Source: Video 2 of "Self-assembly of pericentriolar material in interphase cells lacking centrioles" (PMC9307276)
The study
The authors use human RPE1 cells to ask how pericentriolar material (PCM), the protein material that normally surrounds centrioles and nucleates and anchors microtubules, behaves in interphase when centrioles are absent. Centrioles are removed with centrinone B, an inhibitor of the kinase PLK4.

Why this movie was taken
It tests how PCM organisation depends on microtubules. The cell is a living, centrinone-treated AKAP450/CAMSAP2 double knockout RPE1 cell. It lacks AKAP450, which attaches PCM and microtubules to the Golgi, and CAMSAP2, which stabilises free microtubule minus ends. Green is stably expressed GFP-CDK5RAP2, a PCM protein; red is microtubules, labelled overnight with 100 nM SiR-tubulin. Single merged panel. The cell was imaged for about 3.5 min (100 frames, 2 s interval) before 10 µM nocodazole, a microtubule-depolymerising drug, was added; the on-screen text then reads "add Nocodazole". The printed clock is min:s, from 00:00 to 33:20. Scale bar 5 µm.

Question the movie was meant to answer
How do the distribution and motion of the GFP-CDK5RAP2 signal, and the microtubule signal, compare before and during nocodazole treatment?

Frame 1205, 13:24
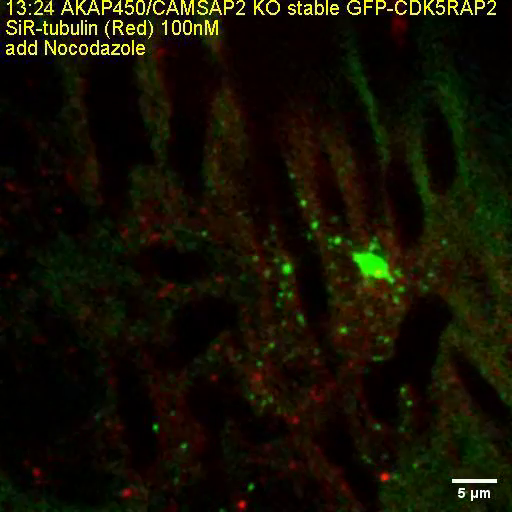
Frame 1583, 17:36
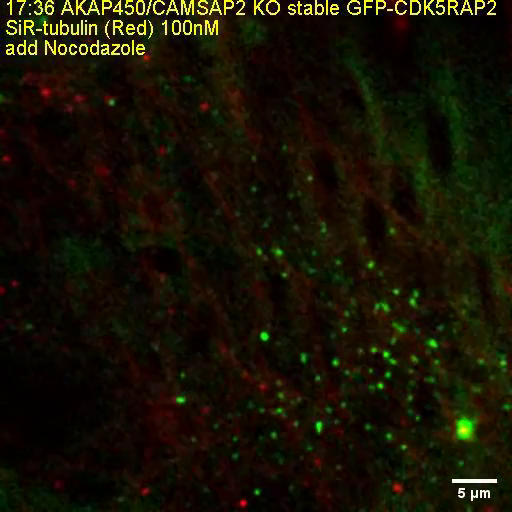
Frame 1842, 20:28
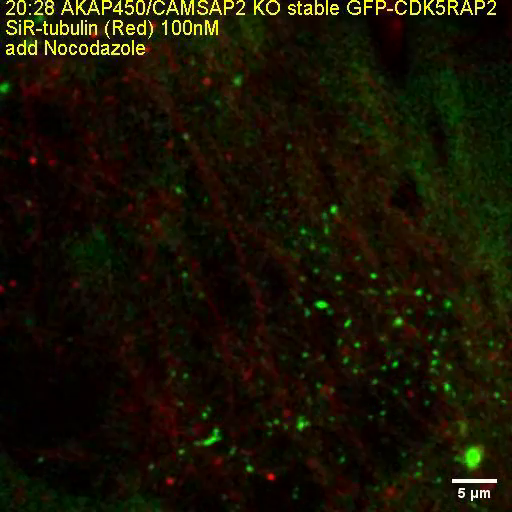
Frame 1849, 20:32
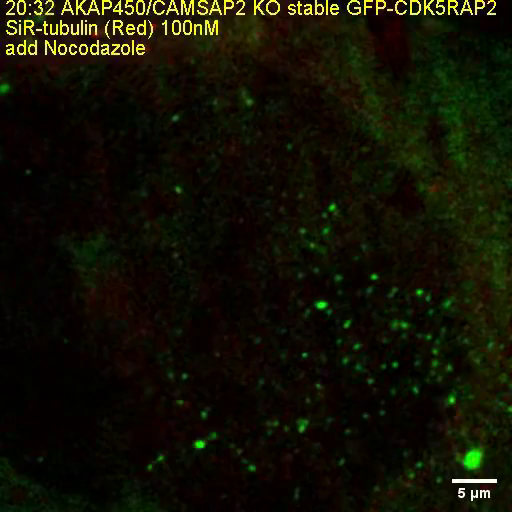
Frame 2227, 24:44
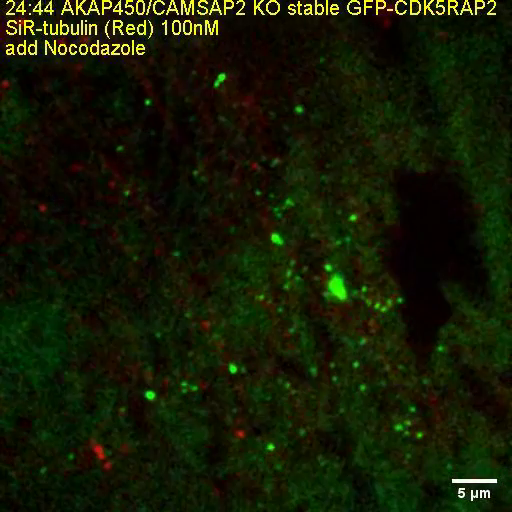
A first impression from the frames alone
The PCM core makes a round trip and ends close to where it started. The notes treat the outward run (about 21 µm by 17:36) and the return (about 24 µm by 24:44) as separate events. On the contact sheets the core at 24:44 lies only about 5 µm, and at 33:20 only about 2-3 µm, from its 13:24 position. These distances are my estimates against the scale bar. Two unrelated excursions need not end at the departure point, least of all after most microtubules are gone. Inference: the core may stay tied to an elastic or reversible structure such as an actin network, the nuclear surface or one surviving bundle, or the cytoplasm may deform and recoil. Chance, or a shift of the cell within the field, remains possible.

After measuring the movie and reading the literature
Round trip: solo outward run, partly carried back
In the one cell filmed, after the microtubule drug the main pericentriolar cluster moves about 25 µm away and comes back close to its starting point in the image, but it sets out alone, returns by another line amid a broad drift of the cell contents, and ends about 8-11 µm from its start relative to those contents, so an elastic tether is not supported.

This rests on one excursion in one cell (1 of 1); none of four other movies opened has a single core in nocodazole. No actin, myosin, membrane or dynein test exists for this cell, so every cause named here is untested.

When microtubules are removed, the main PCM cluster makes a long trip. The first reader saw that it ends near where it began and suggested a tether or recoil. In the image that is correct: 25 µm away at 20:00-20:32, 4.7 µm at 24:44, 2-2.5 µm at 31-33 min, though by then the core is a dim remnant. It is not a shift of the field, since a feature at top right moves only about 1.3 µm during the 24 µm return.

The contents around the core tell a different story. It sets out alone, 9.4 µm in 32 s, while spots within 7 µm move about 1 µm and satellites are stripped off. Little cytoplasm was stretched that could recoil. The paper shows dynein dispersing small clusters while microtubules thin, and this core may be pulled likewise. One test went against that: tubulin signal ahead of the core is low during the first run and only slightly raised afterwards.

On the way back the surroundings move too. Green and red spots drift the same way, over 30-50% of the core's distance, and a large dark gap opens on the right. The core adds movement of its own. Tubulin is high straight ahead in the first return minute (15 of 15 frames) but not in the next two windows. Microtubule loss is known to provoke contraction, but the drift is not clearly convergent, so contraction remains a guess.

The return lies a median 4.1 µm from the outward line. Relative to nearby spots the core is 7.7-8.8 µm from its start at 24:44 and about 11 µm at the end. The spot drift is under-measured (58-89% recovered), and a refocus at 20:32 adds error. This meets the finding's own refutation condition for this cell, but a tether acting on the core alone is not excluded.

Figure 4E shows stills, apparently of this cell, with the core leaving and a remnant back inside the box, without comment; the washout figures do not show it.

Conclusion: near-closure in the image is real, the tether reading is not supported, and two successive movements are the likeliest account (about 65%). Many cells with actin and nuclear labels and myosin or dynein inhibition would decide.

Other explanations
A. Elastic tether or recoil to the start (about 15%). For: 4.7 µm image-frame gap, which holds against the top-right feature. Against: neighbours were hardly displaced outward, so had little to recoil; different return line; 8-11 µm mismatch relative to spots. A tether acting on the core alone, to a structure not moving with the spots, is not excluded.
B. Stage or field shift (under 3%). Against: top-right feature moves 1.3 µm during a 24.2 µm return; neighbours still on the way out. For: spot drift does not fall with distance in one return window (frames 1975-2065, about 2 µm at all distances).
C. Focus artefact (under 5% for the trip). Refocus and display changes at 11:28-11:44 and 20:32-20:56 lie outside the two main runs, where the track is smooth. They weaken spot bookkeeping between start and end.
D. Tie to the nucleus (low). The core is inside the nuclear outline at 11:28-11:36 and at or beyond its lower-right rim at 20:32 (by eye); no nuclear-frame track was possible.
Chance closure belongs to the favoured reading.

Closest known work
PMC9307276 (opened, source) is nearest: same cell and drug, dynein-dependent movement of small clusters during partial microtubule loss. Left as new: the large core also makes a long run, and comes back late amid a broad drift, in one cell.
PMC7348834 (passages opened, review): centrosome position set by dynein pulling and myosin-driven actin flow; local nocodazole shifts it toward the treated side, or away if myosin is inhibited. Differs: local drug, real centrosome.
PMC2705188 (passages opened): microtubule loss raises contractility through GEF-H1 and RhoA. Differs: no PCM tracking.
PMC7399486, PMC12709440 (abstracts only): contractility or retraction after microtubule loss. PMC5051731 (abstract only): MTOC motion in mouse oocytes.

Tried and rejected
Whole-patch correlation of green texture gave near-zero motion outward and -1 to -3 µm per window on the return; support only, as static texture dominates. Long tracks agree with pairwise matching. Synthetic shifts recovered 58-89%. Matching of a top-right feature rejected a field shift. Tubulin-ahead test: against in the first outward run, weak in the second, for in the first return minute, null after. Affine fits did not show clear convergence. No random-walk test and no nuclear-frame track.

